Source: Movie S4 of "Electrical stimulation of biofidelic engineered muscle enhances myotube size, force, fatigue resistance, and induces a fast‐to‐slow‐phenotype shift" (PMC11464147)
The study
The authors build small 3D human skeletal muscle tissues from primary human skeletal muscle cells and dermal fibroblasts (20:1) in a fibrin and Matrigel hydrogel. Each tissue is suspended between two parallel elastic polymer (POMaC) wires in a polystyrene microwell (5 mm long, 1 mm wide) of the Biowire II platform. They study how culture time, chronic electrical stimulation and a drug affect the tissues.

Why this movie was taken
It shows the mechanical behaviour of one representative tissue during electrical field stimulation at 100 Hz; a companion movie uses 1 Hz. Brightfield, 2× objective, one panel, no fluorescent marker. The tissue is the dark vertical band; the two wires run horizontally across its ends. In the study, force is measured from wire deflection, and test stimulation lasts 6 s with 4 ms pulses. The tissue's age, whether it had prior chronic stimulation, the frame interval and when the stimulus starts in the movie are not stated. No clock or scale bar.

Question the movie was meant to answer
How do the tissue and the wires holding it behave over time when it is stimulated at 100 Hz?

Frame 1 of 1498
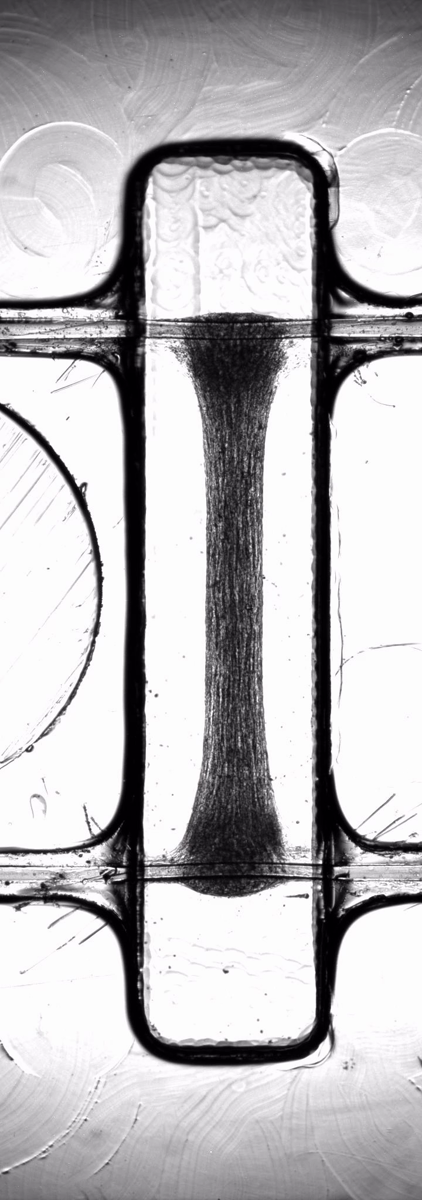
This tissue is a miniature human skeletal muscle: myoblasts that should have fused into multinucleated myotubes, plus a few fibroblasts, have compacted a fibrin and Matrigel gel into a cable anchored on two elastic wires. The narrow waist, flared ends and lengthwise striations show cells and matrix aligned along the line of tension; the striations are probably bundles of myotubes and matrix, since sarcomeres cannot be resolved at 2×. The cells wrap around each wire, with a cap of tissue beyond it, so the wires act as artificial tendons that bend in proportion to force.

In skeletal muscle, each field pulse depolarises the membrane, the voltage sensor in the T-tubules opens ryanodine receptors, and released calcium lets myosin pull on actin. At 100 Hz pulses arrive every 10 ms, faster than calcium can be cleared and the muscle can relax, so twitches should fuse into a tetanus. The movie tests whether this tissue sustains that pull and lets the wires recoil afterwards.

For now the tissue appears to be under modest tension: the lower wire bows only slightly toward the tissue's middle. That fits passive tension from compacted matrix and fibroblast and myotube traction, probably at rest, but one frame cannot exclude active contraction.

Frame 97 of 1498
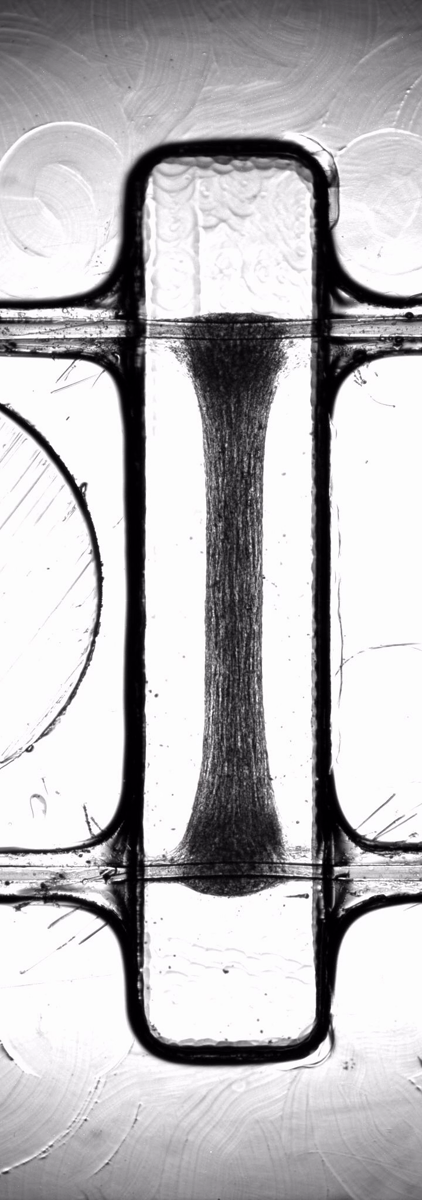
The tissue holds a constant length and tension through nearly all of this interval. Both wires keep the same bend, and the waist, flared ends and lengthwise striations stay in register, with no twitch. Only in the last image does the cable begin to shorten, by about 0.1%, with both wires starting inward together, a change too small to see by eye.

The steadiness supports the earlier reading of a resting muscle under passive tension. Compacted matrix and slow, non-sarcomeric traction by fibroblasts and myotubes can hold the wires slightly bent without calcium-triggered contraction. The myotubes also show no spontaneous beating. Similar human muscle bundles can twitch spontaneously in culture, usually for a few days early in differentiation (PMC4337710), but here any such activity is too weak, too local or too brief to move the wires.

This stretch is therefore probably the pre-stimulus baseline for measuring active force. The first pull at its end probably means that the pulses have just begun to excite the myotubes, although so small a movement needs the following images to confirm it.

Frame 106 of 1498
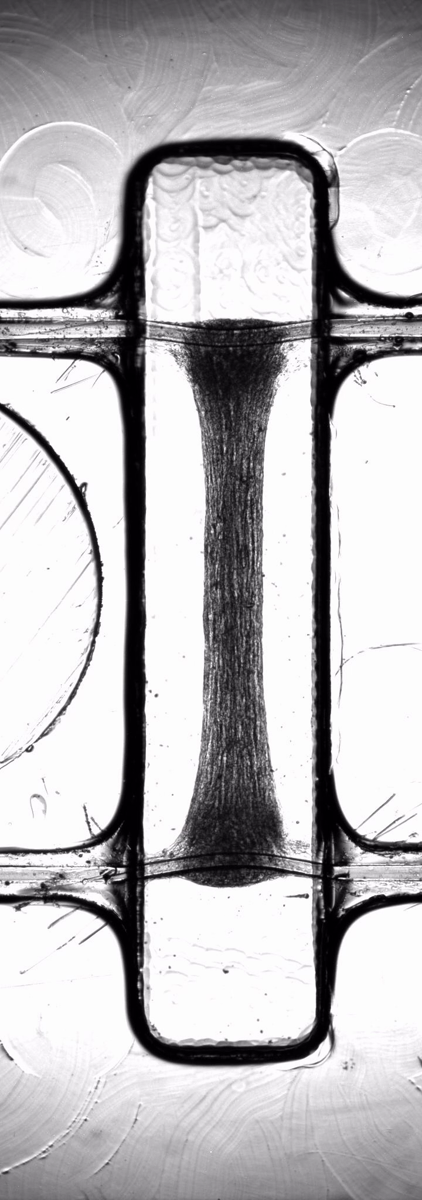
The myotubes have begun to contract together, and the muscle pulls both wires inward at once. The lower wire bows clearly more and the upper one now sags toward the tissue's middle, while the whole cable shortens by roughly 2-3%. Tissue on each wire moves with it, so the anchorage transmits the load without visible slipping. Because both ends carry nearly the same force, the lower wire's larger excursion probably reflects a difference in wire compliance.

The pull builds step by step with no visible relaxation, as expected if 100 Hz pulses keep calcium high and twitches fuse. Tension probably rises gradually as crossbridges attach and stretch the matrix and wires in series; frame sampling could hide a small ripple. The stimulus is not marked, but onset this abrupt fits excitation rather than slow fibroblast traction.

This supports the resting baseline and argues against an earlier tetanic plateau or failed excitation. Whether force has peaked is not yet clear.

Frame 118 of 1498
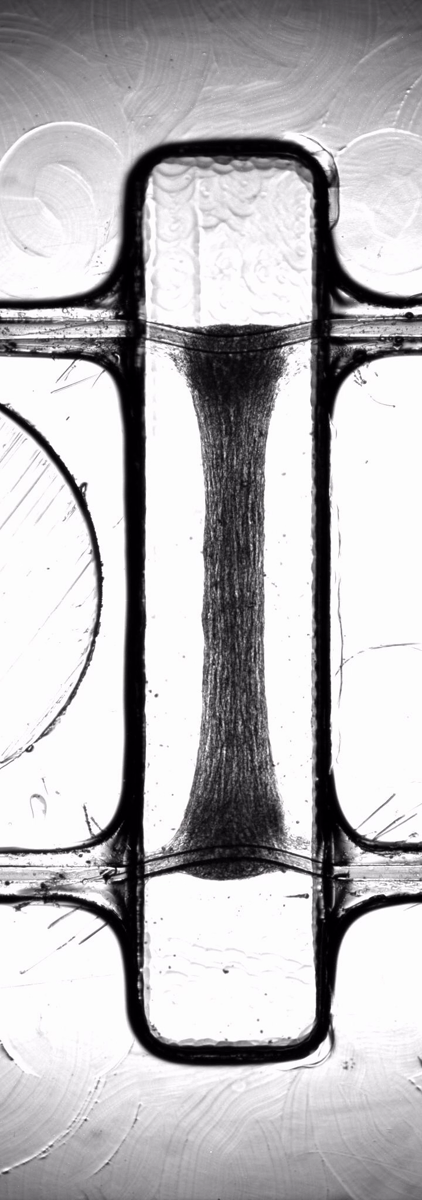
The myotubes are still building force, so the pull at frame 106 was the rising phase of the contraction, not its peak. Both wires bend further toward the tissue's middle, shortening the cable by roughly another 2%, and neither recoils between sampled frames. This strengthens the case for a fused tetanus: if calcium were being cleared between pulses, the wires should spring back, although a small ripple could still escape the frame sampling.

Shortening is fastest at first and then slows, but the wires are still creeping inward, so a plateau is not yet established. Myosin is probably approaching a balance with the rising load, because each increment of shortening must bend the wires further and take up slack in the compliant matrix. Slow crossbridge kinetics, expected with the developmental myosins common in cultured myotubes, could also contribute. The tissue caps continue to move with their wires, and the striations stay continuous, with no visible slip or tearing at this higher load.

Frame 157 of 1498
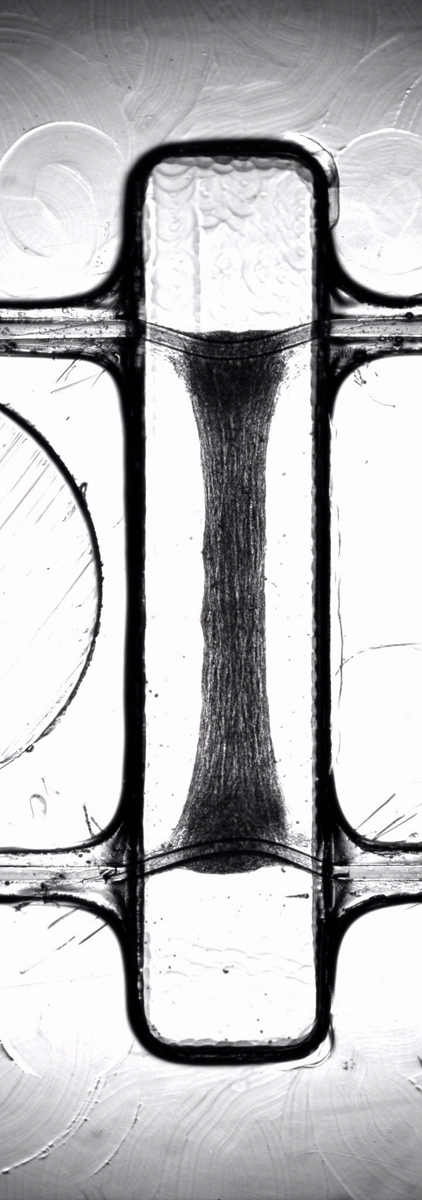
The myotubes are still shortening, but ever more slowly, so the contraction is nearing a plateau without clearly reaching it. Both wires move further toward the tissue's middle, shortening the cable by another 2-3% over a much longer interval than the previous 2% took. Most of this comes early, and only a slight creep remains by the end.

The wires never spring back between sampled frames, so the myotubes sustain their pull with no sign of fatigue or failing excitation. That fits calcium staying high while crossbridges cycle against a load that grows as the wires bend. The late creep may reflect more force, from further crossbridge recruitment or slack taken up in the matrix. Alternatively, the polymer wires could be yielding viscoelastically under nearly constant force, and deflection alone cannot separate these. The caps stay seated on their wires and the striations remain straight and continuous, so the tissue carries the load without visible tearing.

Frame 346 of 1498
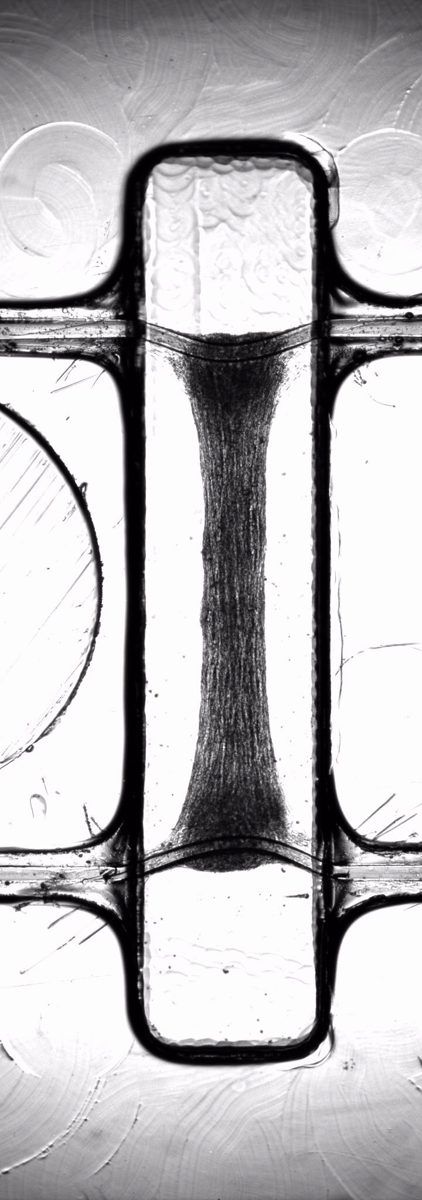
The myotubes bring the contraction to its peak and hold a sustained tetanus. Both wires stay strongly bowed toward the tissue's middle. The cable shortens by only about 0.9% more over an interval far longer than the whole rise, and inward creep stops around frame 316 at roughly 8% total shortening. Pull and wire recoil are now balanced, so the contraction is close to isometric, with myosin heads presumably still cycling and using ATP while the tissue barely changes length.

The myotubes do not shorten equally along the cable: tracked texture puts the middle at roughly 11-12% and the parts toward the flared ends at roughly 6-8%. The thick ends probably share the same load over a larger cross-section that is richer in compacted matrix, so the slender middle does most of the shortening.

By the end the bend has only just stopped deepening, a change of hundredths of a percent that cannot yet be called fatigue. Excitation and calcium release must be keeping enough crossbridges attached, and the attachments and striations remain intact. How quickly the wires recoil once stimulation stops will show how well the myotubes relax.

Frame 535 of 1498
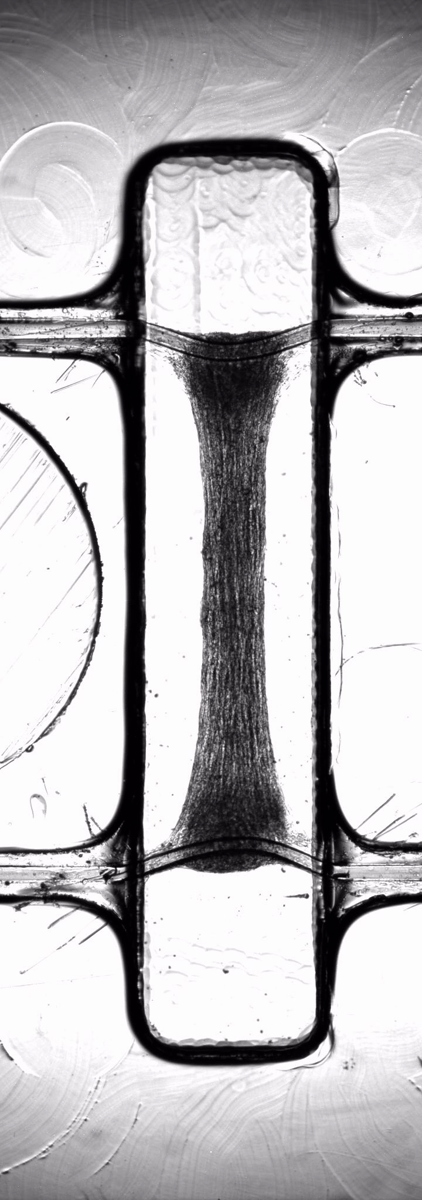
The myotubes keep a fused tetanus but have begun to lose force slowly. Both wires straighten together by a small amount, and the cable lengthens from about 8.05% to 7.7% shortening, a loss of roughly 4% of the active shortening. The drift is smooth and too gradual to notice by eye, and the waist thins slightly with it.

Because the wires bend in proportion to force, a shallower bend means a weaker net pull. Viscoelastic yielding of the polymer would deepen the bend under a steady force, so it cannot produce this change and could even hide part of the loss. Slow yielding of matrix in series with the myotubes may contribute to the lengthening, but the wires would still be reporting lower force.

Calcium release and reuptake probably still hold the thin filaments switched on, since nothing like a relaxation occurs. The slow decline fits early fatigue: fewer myotubes excited by each pulse, less calcium released, or less force per crossbridge. Wire position cannot choose between them. The attachments remain seated, with no visible slip or tearing.

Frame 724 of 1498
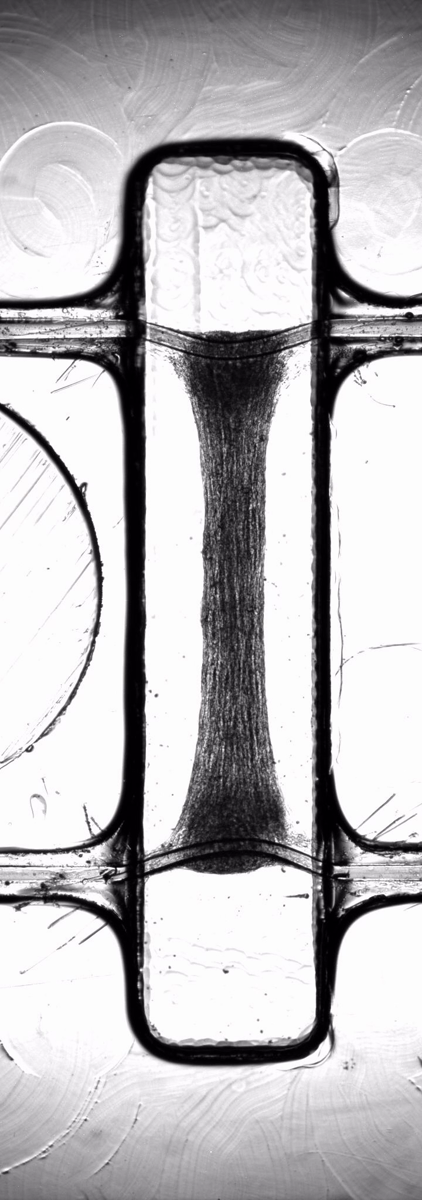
The tetanus continues to sag: the myotubes still pull strongly, but a little less with every image. Both wires straighten steadily and the cable lengthens from about 7.7% to 7.2% shortening, so roughly a tenth of the peak shortening has now been lost. The waist narrows slightly in parallel. There is no step, tremor or twitch, and the striations and attachments stay intact.

Pulses are probably still arriving, because without them calcium pumping into the sarcoplasmic reticulum should let the wires spring back much faster than this. The slow, steady decline points to fatigue within the contraction. In adult muscle, intense activity lets potassium build up outside the fibres, depolarises the membrane, shrinks action potentials and reduces calcium release (PMC10615939). That could act here at 100 Hz, as could accumulating metabolites that weaken crossbridges, or some myotubes dropping out. The movie cannot separate these. It does show that the loss is small at the whole-tissue level, so excitation and ATP supply have not collapsed.

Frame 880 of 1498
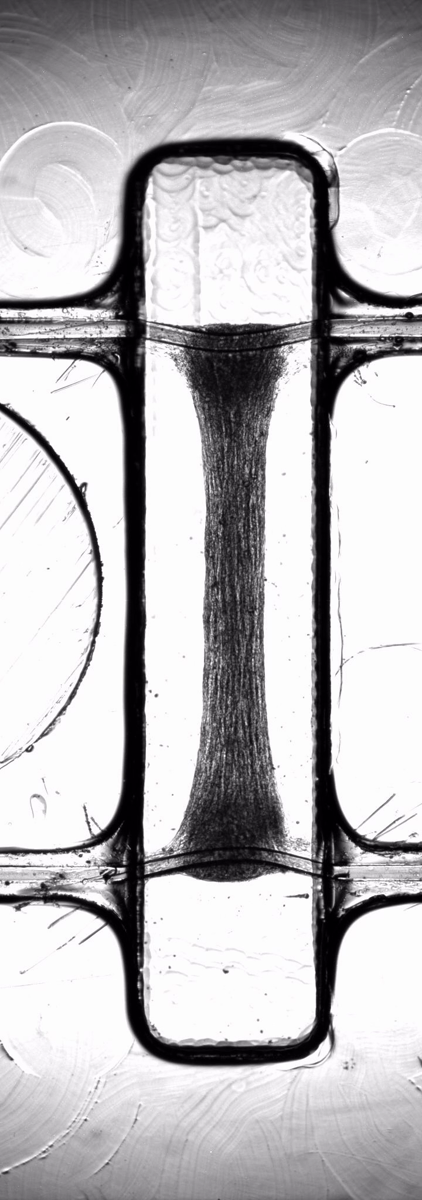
The myotubes have begun to relax. They first continue the slow sag, down to about 6.9% shortening, roughly 15% below the peak. Then, from about frame 859, both wires spring partly back and stretch the cable by about 2.4%, a third of what was left. Release starts gently and speeds up, and the wires are recoiling at about their fastest at the end, so relaxation is well under way but far from complete.

The sharp change from slow sag to fast release fits the end of stimulation better than fatigue, although abrupt failure of excitation is possible because the stimulus is not marked. Without new action potentials, calcium release should stop, SERCA pumps should return calcium to the sarcoplasmic reticulum, and crossbridges should detach without being replaced. The gentle start is expected if calcium must fall some way before force follows. The myotubes do not lengthen themselves; energy stored in the bent wires pulls them out. Tearing or slip is unlikely, since both ends recoil together with caps seated and striations continuous.

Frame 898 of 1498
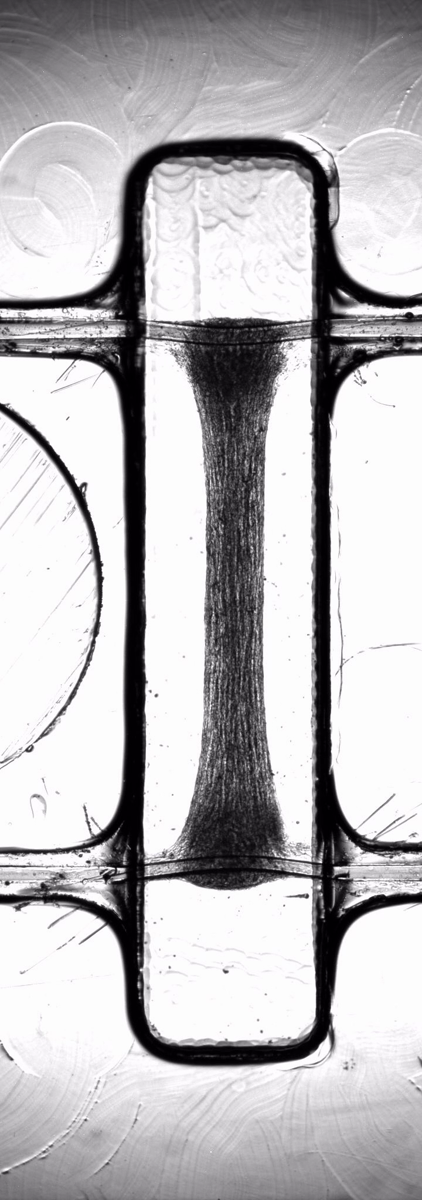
The myotubes continue to relax, and the recoil is now slowing. Both wires straighten further and draw the cable out by another 2.4%, fastest at the start of the interval. By its end the speed has fallen to about half, but the wires are still clearly moving. No renewed pull interrupts this lengthening, which strengthens the case that stimulation has ended.

The slowing probably has two causes: the wires lose restoring force as they straighten, and the last crossbridges detach as SERCA lowers the remaining calcium. Slow calcium reuptake or slow myosin detachment, both plausible in immature myotubes, could stretch out this phase, as could viscoelastic recovery of the matrix and polymer; wire position alone cannot separate them.

The lower wire still bows clearly, and the cable remains about 2% shorter than at rest, roughly a quarter of the peak shortening, so some active tension probably remains on top of the resting passive tension. The caps stay seated and the striations continuous, so the load is falling without visible slip or tearing.

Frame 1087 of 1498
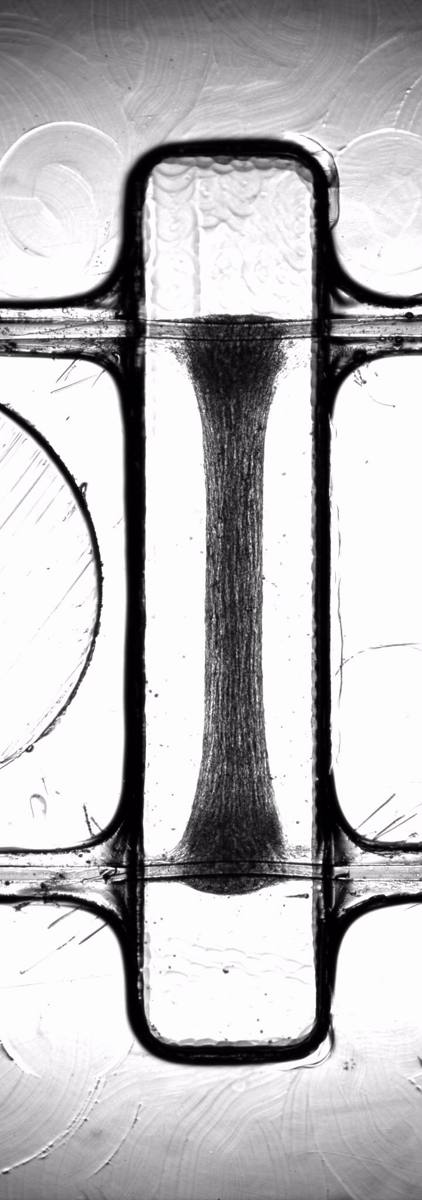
The myotubes are finishing a slow relaxation, and the muscle has nearly settled back to its resting state. Both wires straighten a little further and draw the cable out by about 1.5%. Most of this happens early, and by the end any creep is barely detectable. The upper wire is almost straight, while the lower keeps a shallow bow like the one at the start.

The cable is still about 0.7% shorter than before the contraction, under a tenth of the peak shortening, so most of the active tension has gone. The remaining bow probably reflects mainly passive tension from compacted matrix and cell traction, while the remaining shortening could be a small residual contracture or incomplete viscoelastic recovery. A tail this much longer than the initial release could come from the last calcium clearance and crossbridge detachment, or from matrix and polymer creeping back.

No further twitch appears, supporting the end of stimulation. The intact attachments and near-complete return argue that the tetanus caused little lasting slip or tearing.

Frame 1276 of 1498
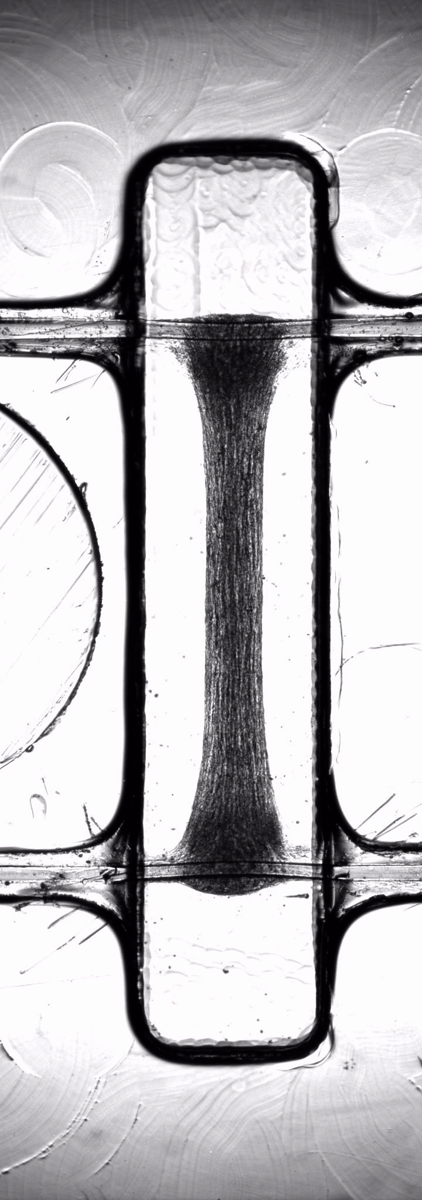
The muscle is close to rest but still lengthening very slowly. The cable draws out by under 0.2% across the interval, too little to see by eye, and stays about 0.5% shorter than before the contraction. To the eye the upper wire is almost straight and the lower keeps its shallow bow, with the waist and striations in register.

Most of the remaining bow is the passive tension seen at the start, from compacted matrix and slow cell traction balanced against the wires. The slow tail on top of it may be stretched matrix and polymer creeping back, or a small contracture fading as the last calcium is cleared. So slow a drift, long after the fast release, favours viscoelastic recovery, but wire position cannot decide. Calcium in the myotubes has probably returned to near its resting level, with few force-producing crossbridges left. No spontaneous twitch or renewed pull appears, which again fits a stimulus that has ended. The caps remain seated and the striations continuous, so no delayed tearing follows the tetanus.

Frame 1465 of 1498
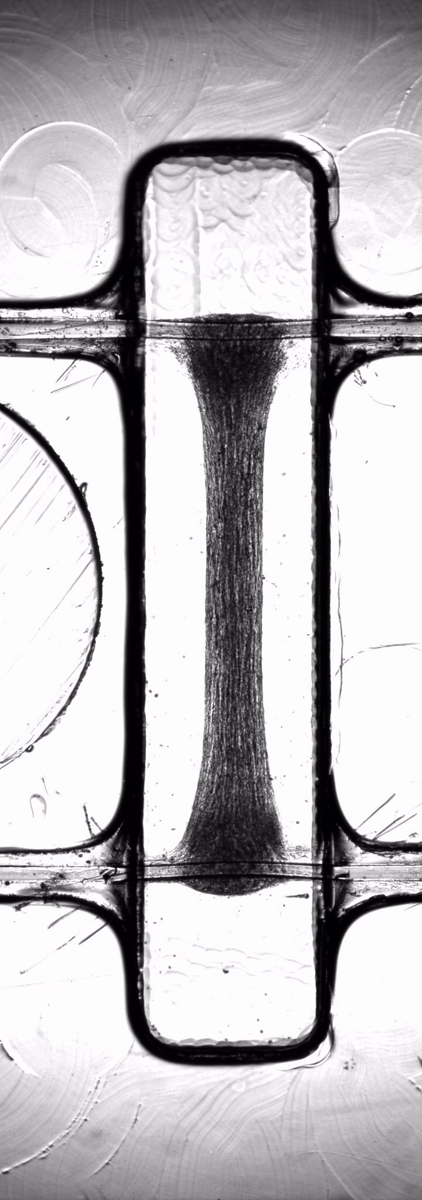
The muscle is almost at rest. The cable draws out by less than 0.1% more, invisible by eye, and remains about 0.4% shorter than before the contraction. The myotubes show no late twitch or renewed contracture. The shallow bow in the lower wire is therefore mostly a balance between wire stiffness and passive tension from compacted matrix and cell traction, with a small remnant of incomplete recovery.

Across the movie, the tissue has gone from rest through a smooth pull and a slowly sagging plateau to a fast release with a long tail. If the pull, lasting roughly 760 frames, matches the study's 6 s test, nine-tenths of the rise took about half a second, half of the release about a quarter of a second, and the tail several seconds more. That is slow compared with adult fast muscle, and probably reflects immature calcium handling and myosin plus the compliance of matrix and wires. The camera would then take about 42 images per second, too few to follow a 100 Hz ripple. Successive images during the hold nevertheless differ in length by less than 0.02%, so any ripple must be very small unless it happened to keep step with the camera.

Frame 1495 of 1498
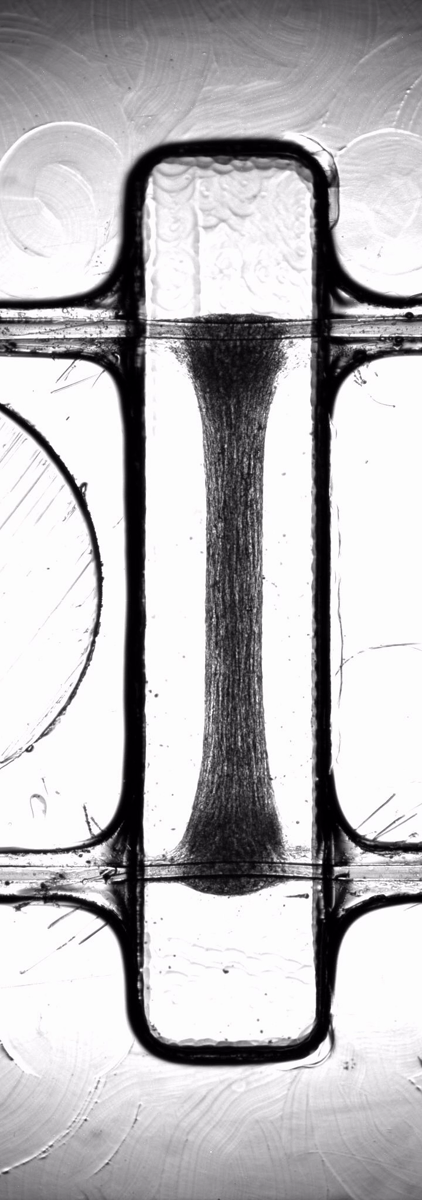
The muscle stays close to rest. Both wires, the cable's length and its striations stay in register, with no twitch or renewed pull; the cable lengthens by only about 0.01% in this short interval. The myotubes therefore show no visible after-contraction, and the passive tension carried by matrix and cells is nearly balanced against the wires' stiffness.

Recovery is almost but not fully complete. The cable is still about 0.4% shorter than before the contraction, some 5% of the peak shortening, and the exposed parts of the wires keep about 2-3% of their peak deflection. Slow viscoelastic recovery of matrix and polymer, small rearrangements where tissue wraps the wires, or a faint contracture could each explain this. The tissue pulled on its two artificial tendons, lost about 15% of its shortening during the hold and then let them spring back, with its anchorage apparently intact. A single tetanus cannot show whether the myotubes have recovered their strength; a second stimulus producing the same wire deflection would test that.

